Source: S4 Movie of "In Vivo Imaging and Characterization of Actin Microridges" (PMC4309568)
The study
The authors image the superficial epithelial cells of living, anaesthetised zebrafish larvae. These cells carry actin microridges, raised F-actin structures on their outer surface. The study asks what microridges are made of, how they behave over time and what regulates them.

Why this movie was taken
It follows microridges in epithelial cells around cell division, with no drug or wound. GFP-UtrCH, a probe that binds F-actin (described as the more stable F-actin), is expressed transiently from the epithelial krt4 promoter. Expression is mosaic, so some cells may be dim or unlabelled. There is one greyscale panel; brighter means more probe signal. Imaging is by spinning disk confocal, and the matching figure uses maximum intensity projections. Frames are 1 min apart for 5 h 46 min, with a clock printed at lower right. The movie caption gives the age as 2 days post fertilization; the matching figure says 30 hours. No scale bar is visible in the frames supplied.

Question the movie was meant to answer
What happens, if anything, to the surface F-actin pattern and the shape of epithelial cells over the course of a division, in the dividing cells and in their neighbours?

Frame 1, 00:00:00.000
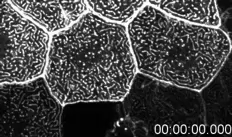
The outer layer of the larval skin is a sheet of flat, polygonal epithelial cells, sealed edge to edge by junctions that an actin belt supports. Each cell also builds microridges on its free surface, low folds packed with F-actin. In other work these ridges have been linked to holding mucus and to apical contractility, and they can assemble from small actin pegs that join end to end. Division tests this arrangement, because a cell must round up, cleave and make a new junction without opening the barrier, and mitosis usually reorganises cortical actin.

At the start every clearly labelled cell looks like an interphase cell: flat and angular, with no rounding or cleavage furrow. UtrCH marks strong junctional bands and a surface full of short, winding ridges. Ridges near the borders often run parallel to them, while the middles of the two large central cells carry more isolated puncta and sparser actin. That could be ordinary variation, immature ridges or early disassembly before mitosis; one frame cannot tell. Borders look thicker where two bright cells meet, probably because both contribute probe. The black polygon below is most likely an unlabelled cell, since its neighbours' edges stay straight and intact, so its actin cannot be judged.

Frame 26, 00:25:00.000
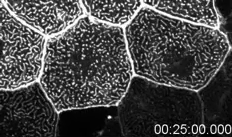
Microridges are continuously remodelled within cells that keep their shape, and the two large central cells now differ more from their neighbours. In the neighbour to the left, ridges bend, break and reconnect within minutes, yet the surface stays filled with winding ridges, some long and lined up along the junction. This is steady turnover, not loss.

In the large cell beside it, by contrast, the surface actin is more fragmented by 25 min, with many dots and short rods in its middle. The right-hand large cell keeps ridges around its margin, but a nearly ridge-free patch, apparent from about 17 min, has become distinct off-centre. A local shift of the balance from actin assembly toward disassembly could explain both. These may be early steps toward mitosis, but ordinary fluctuation remains possible, and the patch could also be membrane dipping out of focus.

Neither cell has rounded or furrowed, and their junctional bands remain continuous, so any change so far concerns the free surface rather than the seal.

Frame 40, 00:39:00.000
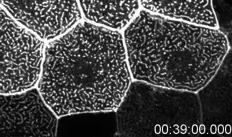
The two large central cells are still in interphase shape, and the actin-poor patches on their surfaces turn out to be dynamic, not a one-way loss. In the right-hand cell the patch is barest from about 25 to 32 min, when only a handful of UtrCH puncta lie in it at any time; by 37 to 39 min slightly more are scattered through it. These are probably actin pegs, the proposed building blocks of ridges, although they do not join into ridges here. The patch held a similar number of puncta before 24 min, so its peg content fluctuates, which weakens my suggestion that it marked progressive disassembly before mitosis. The middle cell, meanwhile, now has a more distinct sparse area at its centre, surrounded by dots and short rods.

The left neighbour's ridges also look shorter and straighter than at 25 min, while still covering its surface, so fragmentation is not unique to the two large cells. Shorter ridges could reflect altered apical tension or faster breakage than joining; UtrCH alone cannot separate these. All three cells keep continuous junctional bands, with no rounding or furrow.

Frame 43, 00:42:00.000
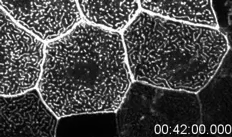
The two large central cells keep their actin-poor surface patches, and nothing yet shows either entering division. In the right-hand cell, a few puncta continue to appear in the patch and vanish from one minute to the next without joining into ridges, as if new pegs are lost before they can be stabilised. By 42 min a diffuse haze lies in the patch and makes its dots hard to tell apart. Similar haze appears in the dim cell below, so some of this signal may come from beneath the surface layer. In the middle cell, the central clearing is more sharply defined, with short rods and dots still dense around it. Local actin disassembly, or poor peg survival there, would explain this.

In the left neighbour, several ridges beside the junction can be followed for all three minutes while shorter pieces farther in rearrange, suggesting that junction-associated ridges are more stable. Junctions stay continuous and cell outlines angular, so the remodelling remains confined to the free surface.

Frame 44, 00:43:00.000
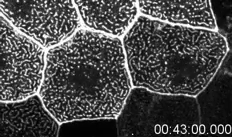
The skin sheet was carried along as a unit over this minute, while its cells stayed in interphase shape. All the borders shift the same way, somewhat farther on the left than on the right, and every cell keeps its neighbours and angular outline. A slight movement of the larva or mount explains this better than cell migration or mitotic contraction.

Actin turnover on the free surface continues at its earlier pace. In the left neighbour, a long ridge and several junction-side ridges travel with the border, while shorter pieces between them change length and connections. Both large cells retain their actin-poor patches, with only a few dots in the middle cell's clearing, so one minute's turnover has not refilled them with ridges.

The haze fades in the right-hand patch and in the dim cell below, yet appears near the upper borders of both large cells. That shift, alongside the sheet's movement, strengthens the idea that some haze comes from beneath the ridges, perhaps with a small focus change.

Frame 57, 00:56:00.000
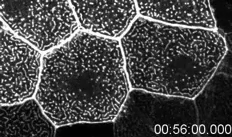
Over these 13 minutes the cells keep remodelling their ridges without entering mitosis; both large cells stay flat and angular, with unbroken junctional actin. The left neighbour lines up several ridges in a fan beside its upper corner by 45 min, and by 54 min a longer ridge has appeared along the junction, probably by end-to-end joining of shorter pieces. By 56 min much of the fan has shortened, so junction-side ridges turn over too, and their stability, suggested at 42 min, lasts minutes rather than being fixed.

The middle cell increasingly divides its surface: mostly dots and short rods above its clearing, more connected ridges along its lower margin. Assembly may be favoured near that border, though fragmentation elsewhere is not specific to this cell.

The right-hand patch persists in the same part of its cell, although a few dots still come and go. A lasting local influence, perhaps an underlying nucleus, is possible, but no nuclear marker tests this.

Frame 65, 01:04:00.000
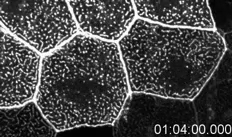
The two large central cells remain in interphase, flat and angular with unbroken junctional actin, while their free surfaces keep reorganising. In the middle cell, the actin-poor clearing spreads sideways from about 59 min and stays broad at 64 min, despite dots coming and going inside it. Above it the surface stays mostly dots and very short rods, while longer pieces persist along the lower margin, so the cell's surface remains divided, with joining favoured near that border.

Both large cells have also widened slowly, to outlines about 8% larger in area than at the start. In other work, myosin contraction of the apical cortex relieves surface tension and lets pegs coalesce (PMC7535935), so a widening surface could disfavour joining. That is a guess, since no myosin or tension is reported here.

The right-hand cell keeps its patch, but faint oblique streaks cross it from 59 to 61 min and then fade. They are thinner and dimmer than ridges, so they may be deeper actin seen where ridges are absent. Around the patch, a looped ridge forms toward the upper right and a longer ridge lies along the lower right junction, so this cell can still assemble ridges.

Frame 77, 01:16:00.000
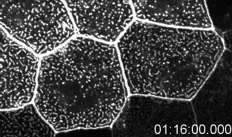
The right-hand cell's free-surface actin shifts further toward short pieces, while both large cells stay in interphase, flat and angular with unbroken junctional bands. The looped ridge it had built toward its upper right breaks up within a few minutes, and by 76 min its middle carries mostly dots and short rods. Its patch is less sharply bounded, as dots and short pieces enter from the edges without forming a ridge network. Pegs probably still form there, but joining lags behind breakage. This could precede mitosis, but reversals in earlier notes argue against assuming it.

The middle cell keeps mostly dots and short rods above its clearing. Scattered dots now partly divide that clearing, while longer ridges curve along its lower margin.

In the cell above the left neighbour, ridges beside the junctions remain aligned while their pieces change length and connection. Junctions may therefore guide ridge orientation even as individual ridges turn over.

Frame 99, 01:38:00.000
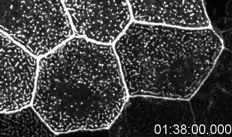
The skin cells shift toward shorter, more separate actin structures, and because the shift spans several cells it looks more like a sheet-wide change than preparation for one division. Both large cells remain flat and angular with unbroken junctional bands. In the middle cell, the longer curved ridges along the lower margin break down to mostly short rods by 98 min, while its clearing persists with only scattered dots. The cell above the left neighbour also becomes sparser and more dotted away from its borders. Weaker joining of pegs, perhaps through altered apical contractility, could explain this, but UtrCH does not measure tension.

The left neighbour still carries many short rods, so the shift is uneven. Ridges beside the upper cell's junctions remain aligned while their pieces change, again consistent with guidance by the junction.

In the right-hand cell, long thin streaks cross the patch around 83 min and then fade, resembling those at 59 to 61 min. Their recurrence where ridges are absent fits deeper actin better than ridge assembly.

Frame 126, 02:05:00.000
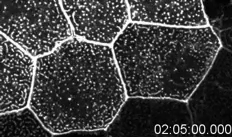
The middle cell now spreads its actin almost evenly as separate dots, so its ridge pattern is more thoroughly fragmented than before, although it remains flat and angular. Its clearing, dotted but still plain until about 120 min, fills with UtrCH dots within a few minutes, and by 124 to 125 min its edge is hard to trace. Over the longer period, rods along its lower margin become shorter and sparser. Pegs therefore persist across the surface while joining fails, which looks less like wholesale F-actin loss than like ridges reverting to their units. This could precede mitosis, but the cell above is also dotted. The left neighbour still has winding ridges, including a long one beside the junction, so any sheet-wide influence is uneven.

The border between the middle cell and the cell above the left neighbour becomes wavy and is clearly kinked by 125 min, while staying continuous. Locally reduced or uneven junctional tension is a likely cause. The right-hand cell keeps its patch, crossed by only a few dots and rods.

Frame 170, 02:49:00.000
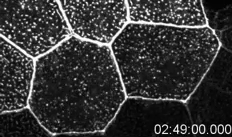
The middle cell now loses surface actin as well as ridge connections. Its clearing, filled at 125 min, reopens from about 134 to 146 min, so that filling was brief. The cell is mostly dots with few rods, and many dots become smaller, fainter and sparser between 154 and 169 min, with dot density falling by roughly a third in the last ten minutes. Its upper junctions and the upper cells' dots stay bright, so bleaching alone is unlikely. Net disassembly of pegs, or shrinkage below detection, fits better. This revises my 125 min view that pegs persisted and only joining failed.

The right-hand cell follows more slowly: its remaining rods become fine dots, which repeatedly enter the old patch and blur its edge without rebuilding ridges. The left neighbour keeps short winding ridges until about 162 min but is mostly dotted by 169 min, so the change still extends beyond the two large cells. Pre-mitotic disassembly is plausible in those two, but neither has rounded.

The kinked border straightens by about 147 min, so any loss of junctional tension was local and reversible. The seal stays continuous while the free surface is dismantled.

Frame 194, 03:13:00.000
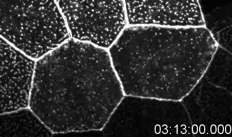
The two large cells now part from their neighbours by dismantling most of their surface actin pegs and then contracting, the middle cell first. Its dots thin markedly by 173 to 177 min, whereas the right-hand cell stays finely dotted until about 177 min, then thins to a few weak puncta by about 185 min. The cells above keep bright dots and the left neighbour keeps dense dots and short rods, so bleaching or a sheet-wide cause fits poorly. This makes pre-mitotic disassembly the stronger reading, and my 98 min preference for a sheet-wide change does not explain this later loss.

As pegs go, a faint haze replaces them, with brighter, changing patches inside the junctions, in the middle cell by 181 to 185 min and in the right-hand cell by 193 min. Actin is probably being redeployed to the cortex, though unbound probe or deeper actin could contribute.

Until then both outlines had been slowly widening. The middle cell's now shrinks by about 8% from 176 to 193 min and the right-hand cell's by about 6% from 186 min, while some borders bow outward. This is probably early mitotic rounding. Junctions remain continuous, and neither cell has furrowed.

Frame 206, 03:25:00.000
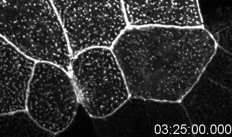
The middle cell divides, confirming that its peg loss preceded mitosis. It is still a single polygon at 198 min, cleaving from an already contracted outline. By 199 min its upper and lower borders pinch inward and a faint UtrCH band spans it, probably the contractile ring, partly below the surface. The borders are then drawn deeper and the band brightens unevenly, leaving two rounded daughters by 205 min.

Surface actin returns during cleavage: both daughters carry brighter dots and some short rods by 199 to 201 min. Pegs therefore probably reassemble at mitotic exit, although shrinking apical area could also crowd them.

The furrow starts in the left upper neighbour's border, just beside the corner it shares with the right one. The left neighbour is drawn in deepest, as a wedge that keeps a short contact with the right daughter, while the shared corner is dragged down less; the unlabelled cell opposite is drawn in too. The ring's force therefore reaches across junctions. By 205 min a thin dark slit lies at that corner, either a small local separation or a membrane dip.

The right-hand cell remains uncleaved but shrinks by a further 6% or so, as its fine dots become more numerous over the haze.

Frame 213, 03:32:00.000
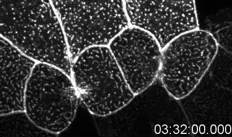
The right-hand cell now divides as well, so its peg loss also preceded mitosis. It is still an unfurrowed polygon at 206 min; a short UtrCH streak appears near its lower margin at 207 min, and by 208 min a faint band, probably the contractile ring, spans it as both borders dip. Ingression is fast until 210 min, then slows as the band condenses into a short bright bar between two rounded daughters. The upper neighbour's junction is drawn into a deep V without visibly detaching, again showing force carried across junctions.

The sisters' combined apical outline shrinks by about a sixth from 206 to 212 min, which could crowd their dots, and in other work apical contraction helps pegs join (PMC7535935). Yet the right daughter forms short curved rods by 210 to 212 min, while its sister, at least as narrowed, keeps mostly finer dots. Shrinkage alone therefore explains this poorly; pegs are probably joining again, at different rates in the two sisters.

Between the first pair, actin gathers into a compact focus with short radiating strands, probably the ring's remnant and the new contact. The dark slit at that pair's upper corner persists. Rods also increase in the pair's right daughter.

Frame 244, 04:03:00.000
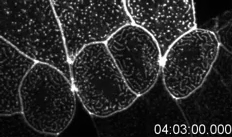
The daughters rebuild ridges while their neighbours stay mostly dotted. In the second pair's left daughter, which lagged its sister, dots give way to short rods by 222 min, then long curved ridges form beside its older junctions by 228 to 238 min. Its middle empties, and fine dots remain near the division site. Pegs probably join first where established junctions favour alignment. This daughter's outline widens by about a tenth between 216 and 243 min, so ridge growth fits renewed assembly better than crowding. The other daughters also fill from the margins around sparser centres, the first pair's left one most faintly.

At each division site, actin strands radiate into both sisters and then withdraw. They are strong in the second pair at 217 to 226 min and mostly gone by 238 min, leaving a compact bright focus, as happened slightly earlier in the first pair. The whole field dims somewhat meanwhile, but the strands fade more than the surfaces around them. They may be actin shed from the ring or protrusions at the new contact. The slit at the first pair's upper corner has closed by 217 min. The sisters still meet only at this focus, with the neighbours' wedges still in place, so no long new junction has formed.

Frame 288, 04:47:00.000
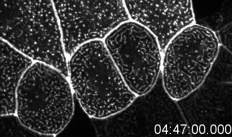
The sisters in both pairs now build a longer junction with each other. Until about 258 min each pair meets at a compact bright focus, but from about 265 to 272 min the focus stretches into a short seam, most clearly in the second pair. The upper neighbours' wedges retreat slightly from between the sisters, so junctional actin is probably spreading out from the old ring site as the new contact grows. The seam is still short, and no gap opens between labelled cells.

Ridge rebuilding diverges. The second pair's left daughter joins its ridges into nearly continuous lines parallel to its older junctions, supporting their role as guides, while its centre stays sparse. Its sister keeps many short, winding ridges. The first pair divided earlier, yet its right daughter reverts from short rods to mostly dots and its left carries dots and short rods. Time since cleavage alone therefore does not set ridge length. The upper neighbours remain dotted without having divided, so peg joining is probably also limited by local conditions.

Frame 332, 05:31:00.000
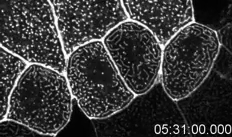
The daughters are settling back into an epithelial shape while they extend their shared junctions and rebuild ridges from the edges inward. Both sister seams lengthen gradually into lines several times longer than the compact foci left after cleavage, and the upper neighbours' wedges retreat further. The first pair's left daughter also spreads a little toward its outer neighbour and becomes more angular, probably as tension spreads along the enlarged junctional belt.

All four daughters now carry ridges parallel to their margins around sparse centres. The first pair's daughters, still rich in dots inside, gain fine lines along their junctions, so their reversion to dots was not a lasting failure to rebuild. The second pair's right daughter lengthens its outer ridges and acquires a clearing by about 324 min.

The upper neighbours stay dotted, yet one forms short rods beside its junction from about 309 min that break up by 331 min. Junctions probably favour peg joining there too, but these rods did not persist.

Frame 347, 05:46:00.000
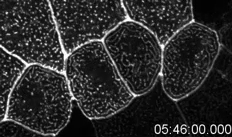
The daughters keep rebuilding their surface while the shape of the sheet holds nearly steady. Both sister seams persist as continuous junctions with little further lengthening. Diffuse actin beside the lower end of the second pair's seam draws down to a compact spot by 344 to 346 min, so the vertex there is probably maturing.

Ridges parallel to the margins remain in all four daughters. The second pair's left daughter now carries winding ridges in its formerly sparse middle, so joining is no longer confined to the edges. Its sister and the first pair keep sparser centres and many short pieces, so recovery is incomplete more than two hours after cleavage.

The upper neighbours remain dotted. The leftmost of them bears short spikes along its border with the first pair's left daughter, perhaps small junctional protrusions. Its dots look dimmer and sparser by 346 min, but junctions dim slightly too, so bleaching or focus could contribute, and preparation for mitosis cannot be inferred.

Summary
Superficial skin cells keep continuous actin belts at their junctions while each remodels the ridges on its free surface. Ridges appear to form when actin pegs join and to break back into pegs within minutes. From 0 to about 98 min, both large central cells stayed flat and angular while their ridges shortened and actin-poor patches came and went. The middle cell was almost entirely dotted by 125 min. Both outlines widened slowly, by about 13% over nearly three hours. The middle cell's dots thinned by 173 to 177 min and the right-hand cell's by about 185 min, leaving a faint haze, probably cortical actin. Each outline then shrank by about 8 to 10% before cleavage. The middle cell cleaved at 199 to 205 min and the right-hand cell at 207 to 212 min, each drawing attached neighbours into the furrow. Dots and short rods returned during cleavage, and ridges grew along older junctions from about 222 min. Sister contacts lengthened from compact foci into seams after about 265 min. By 346 min ridges followed the margins of all four daughters, but recovery was incomplete.

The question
Both dividing cells broke their ridges into pegs, lost most pegs, contracted, cleaved into rounded daughters, then rebuilt ridges (0, 125, 185, 193, 205, 212 and 346 min). Dissolution just before periderm division and reassembly at the end of cytokinesis are also reported elsewhere (PMC7535935). Neighbours did not lose their pegs in step; their junctions were pulled toward the furrow and partly recovered as the sister seams grew (212, 272 and 331 min). A thin dark slit at one corner beside the first furrow closed by 217 min; without a membrane or junction marker, a brief separation cannot be excluded. The movie answers clearly for this sequence in two cells, and partly for neighbours and mechanism. Several neighbours also became dotted without dividing, so fragmentation alone does not predict mitosis; the later peg loss and contraction do so better. In the study's movie of a cell that does not divide, ridges turned over for 105 min yet stayed long, so fragmentation is not simply what this probe shows with time, although that larva was imaged less often. Without a chromosome marker, the mitotic stage of peg loss is unknown. UtrCH cannot separate lost actin from lost probe binding, or show membrane ridges directly.

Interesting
1. The upper neighbours changed from ridges to dots and stayed mostly dotted through 346 min, while the smaller daughters regained ridges. Stretch or low apical contractility might prevent joining. Area alone cannot be the rule: the dividing cells lost ridges while widening, but pegs did not join as they contracted, and daughters' ridges grew while their outlines re-expanded. The pattern is clear, the cause a guess; measure apical area alongside a myosin reporter, and alter tension by laser cutting or myosin inhibition.

2. Daughters rebuilt ridges first beside older junctions and parallel to them, often around sparse centres. Junctions may template alignment or supply assembly factors. I am fairly sure of the pattern, not of guidance; track single pegs with a junction marker, then disrupt one border locally.

3. Two adjacent cells began cleavage about 8 min apart, with similarly oriented furrows. They could share a mechanical or cell-cycle cue, but two divisions may coincide by chance, so confidence is low. Image larger sheets with chromosome and cell-cycle reporters, compare timing and orientation with randomised pairs, and test whether stretching one cell changes its neighbour's timing.

